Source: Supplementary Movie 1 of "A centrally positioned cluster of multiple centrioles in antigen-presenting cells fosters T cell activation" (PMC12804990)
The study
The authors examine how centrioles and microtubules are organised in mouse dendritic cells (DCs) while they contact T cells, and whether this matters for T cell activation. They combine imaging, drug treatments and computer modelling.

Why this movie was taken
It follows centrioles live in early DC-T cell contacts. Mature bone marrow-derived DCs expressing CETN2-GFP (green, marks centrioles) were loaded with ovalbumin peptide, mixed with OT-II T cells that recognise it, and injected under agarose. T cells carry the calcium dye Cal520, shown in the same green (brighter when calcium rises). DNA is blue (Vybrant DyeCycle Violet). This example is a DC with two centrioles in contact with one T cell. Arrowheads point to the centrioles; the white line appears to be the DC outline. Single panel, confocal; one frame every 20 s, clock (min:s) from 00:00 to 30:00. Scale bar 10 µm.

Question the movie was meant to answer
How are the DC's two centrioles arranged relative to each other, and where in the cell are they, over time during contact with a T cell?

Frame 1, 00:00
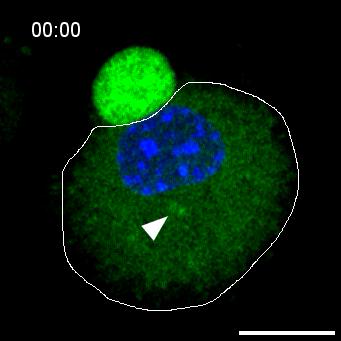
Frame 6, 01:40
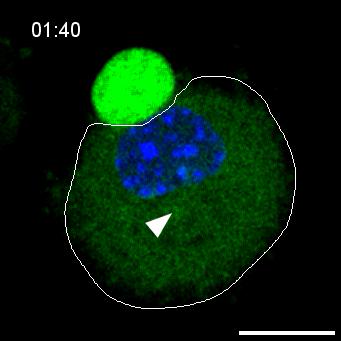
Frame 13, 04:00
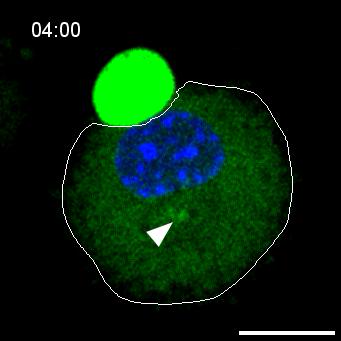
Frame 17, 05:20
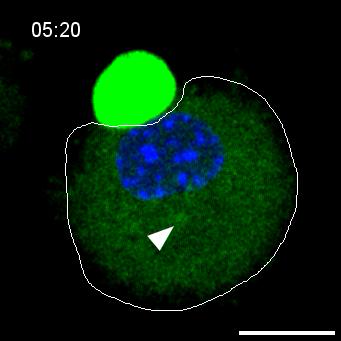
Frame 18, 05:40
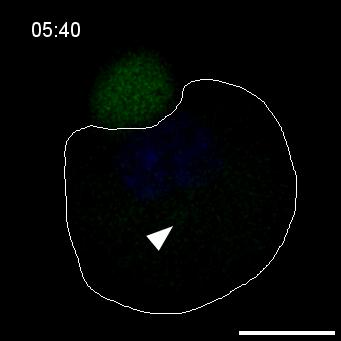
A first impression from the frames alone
The DC keeps both centrioles paired and central through 30 minutes of T cell calcium signalling, without docking at the synapse. Seen: every visible CETN2-GFP focus lies near the middle of the DC, about 10-11 µm from the T cell and on the far side of the nucleus, while Cal520 stays high. Known: T cell centrosomes generally dock at the synapse, and reports for DCs disagree. Inference: in this contact, T cell activation does not require DC centrosome docking. A central aster might serve several contacts or directions equally. Earlier movement before 00:00 and movement in depth are not excluded.

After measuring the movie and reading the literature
Dendritic cell centrioles stay central, away from synapse
In one dendritic cell touching one brightly signalling T cell, the centrioles were found near the middle of the cell, behind its nucleus, in every frame clear enough to judge (51 of 90), and never at the contact, which is what the source paper itself reports.

What cannot be tested comes first. This movie has one contact, one focal plane, no first touch, no resting T cell, no antigen-free partner and no shift of the centrosome. It can show where the centrioles are, not why, nor whether it matters.

The position is real. In 51 of 90 usable frames a centriole focus stands clear of noise, and in all 51 it is the brightest spot searched in the cytoplasm. In none is it nearer than 9.9 µm to the T cell. It lies about 2.4 µm from the cell's centre and 2.5 µm from the nucleus, on the far side of the nucleus. Two foci are resolved in 43 frames, 1.35 µm apart, without trend. A drift of about half a micrometre is away from the contact.

Some measurements are weaker. The other 39 frames are too dim, with the longest gap about 3.5 minutes; in 8 the brightest spot is elsewhere, but at noise level. Averages registered on the nucleus find the pair in its usual place in 13 of 15 windows. The T cell signal is saturated and dips several times, so its calcium course cannot be read.

All three other live movies show no movement to a contact. In Movie 3 the centrioles lean towards the T cell (ratio 0.87) but stay 5.4 µm or more away; in Movie 4 they stay at least 13 µm away. In Movie 2 the projected gap falls to 2.1 µm as a T cell comes over the DC, which I read as overlap, not docking.

The claim that activation does not need DC docking is therefore only partly supported here: a bright T cell and an undocked DC centrosome coexist in this contact. The wider case is the paper's own. It reports no net movement with or without antigen, citing these movies, and calls DC polarization dispensable. Fig. 5, Supplementary Figs 6 and 7 and Fig. 6 plot mean ratios near 1, although single cells vary widely. Supplementary Fig. 7a shows this very cell, and the discussion gives the central-aster idea.

The field's disagreement is in print too: a 2021 review sets polarization against its absence, and a 2016 review presents the polarizing case. The original polarization paper could not be opened.

This is the source paper's headline result, confirmed in one cell; nothing new remains.

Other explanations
1. Docking before 00:00 or after 30:00 (about 5%): first touch is not filmed; recording began just after mixing and the authors' fixed 1-20 h data argue against later docking on average. 
2. Transient docking in weak frames (under 3%): the longest gap is about 3.5 min, so a 10 µm trip and return is not strictly excluded, but averages mostly find the usual place. 
3. Focus or depth (under 5% as an account of position): auto-focus was set on the centrioles; focus loss probably explains the fading (inference). Depth cannot be measured; the lateral gap alone excludes docking in legible frames. 
4. Noise foci: excluded in the 51 strong frames (6-16 SD against at most 4.8). 
5. Cell geometry alone sets the position (likely contributor, not separable here): in Movie 3 the centrioles are on the T cell side of the nucleus yet about 1.9 µm from the centroid. In these few cells the centre predicts position better than the side of the nucleus does (inference).

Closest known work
PMC12804990 (opened, source): same movie, observation and conclusion, with many more cells and antigen-free comparison. Nothing is left as new. 
PMC7900162 (opened, 2021 review): says electron microscopy of T cell-DC conjugates and live imaging of plasmacytoid DCs (Mittelbrunn 2009; Ueda 2011) did not find the MTOC near the membrane, so translocation is dispensable, and cites Pulecio 2010 for the opposite. Differs: a review, no live centriole tracking of its own quoted. 
PMC4780025 (opened, 2016 review): describes Cdc42-dependent DC MTOC reorientation to the contact after microbial maturation, the contrary result. 
PMC2989776 (Pulecio 2010): tried, not in the open collection; known here only through reviews and the source, which says naive CD8+ T cells, whereas OT-II cells here are CD4+. 
PMC9197222 (opened): T cell centrosome, not the DC one. PMC13078997 (opened by keyword): DC synapse shape; no passage on MTOC position returned.

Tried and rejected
False-focus test: no competitor above 4.8 SD. T cell brightness against centriole distance: rho 0.64, set aside because both rise over time, the T cell is clipped, and its brightness can change its thresholded outline. Spacing trend: none. First automated pass on Movie 2 failed (2 usable frames; the outline leaves the picture); redone with a seeded track, 90 of 90 frames. Its 2.1 µm minimum was not accepted as docking because the T cell comes over the DC while the centrioles stay beside the nucleus; in projection alone this cannot be settled. Movies 3 and 4 were retracked from a seed; in Movies 3 and 4 the multiple centrioles were followed by one focus, so clustering was not tested. The T cell trace in a check was mis-indexed; a check is correct.

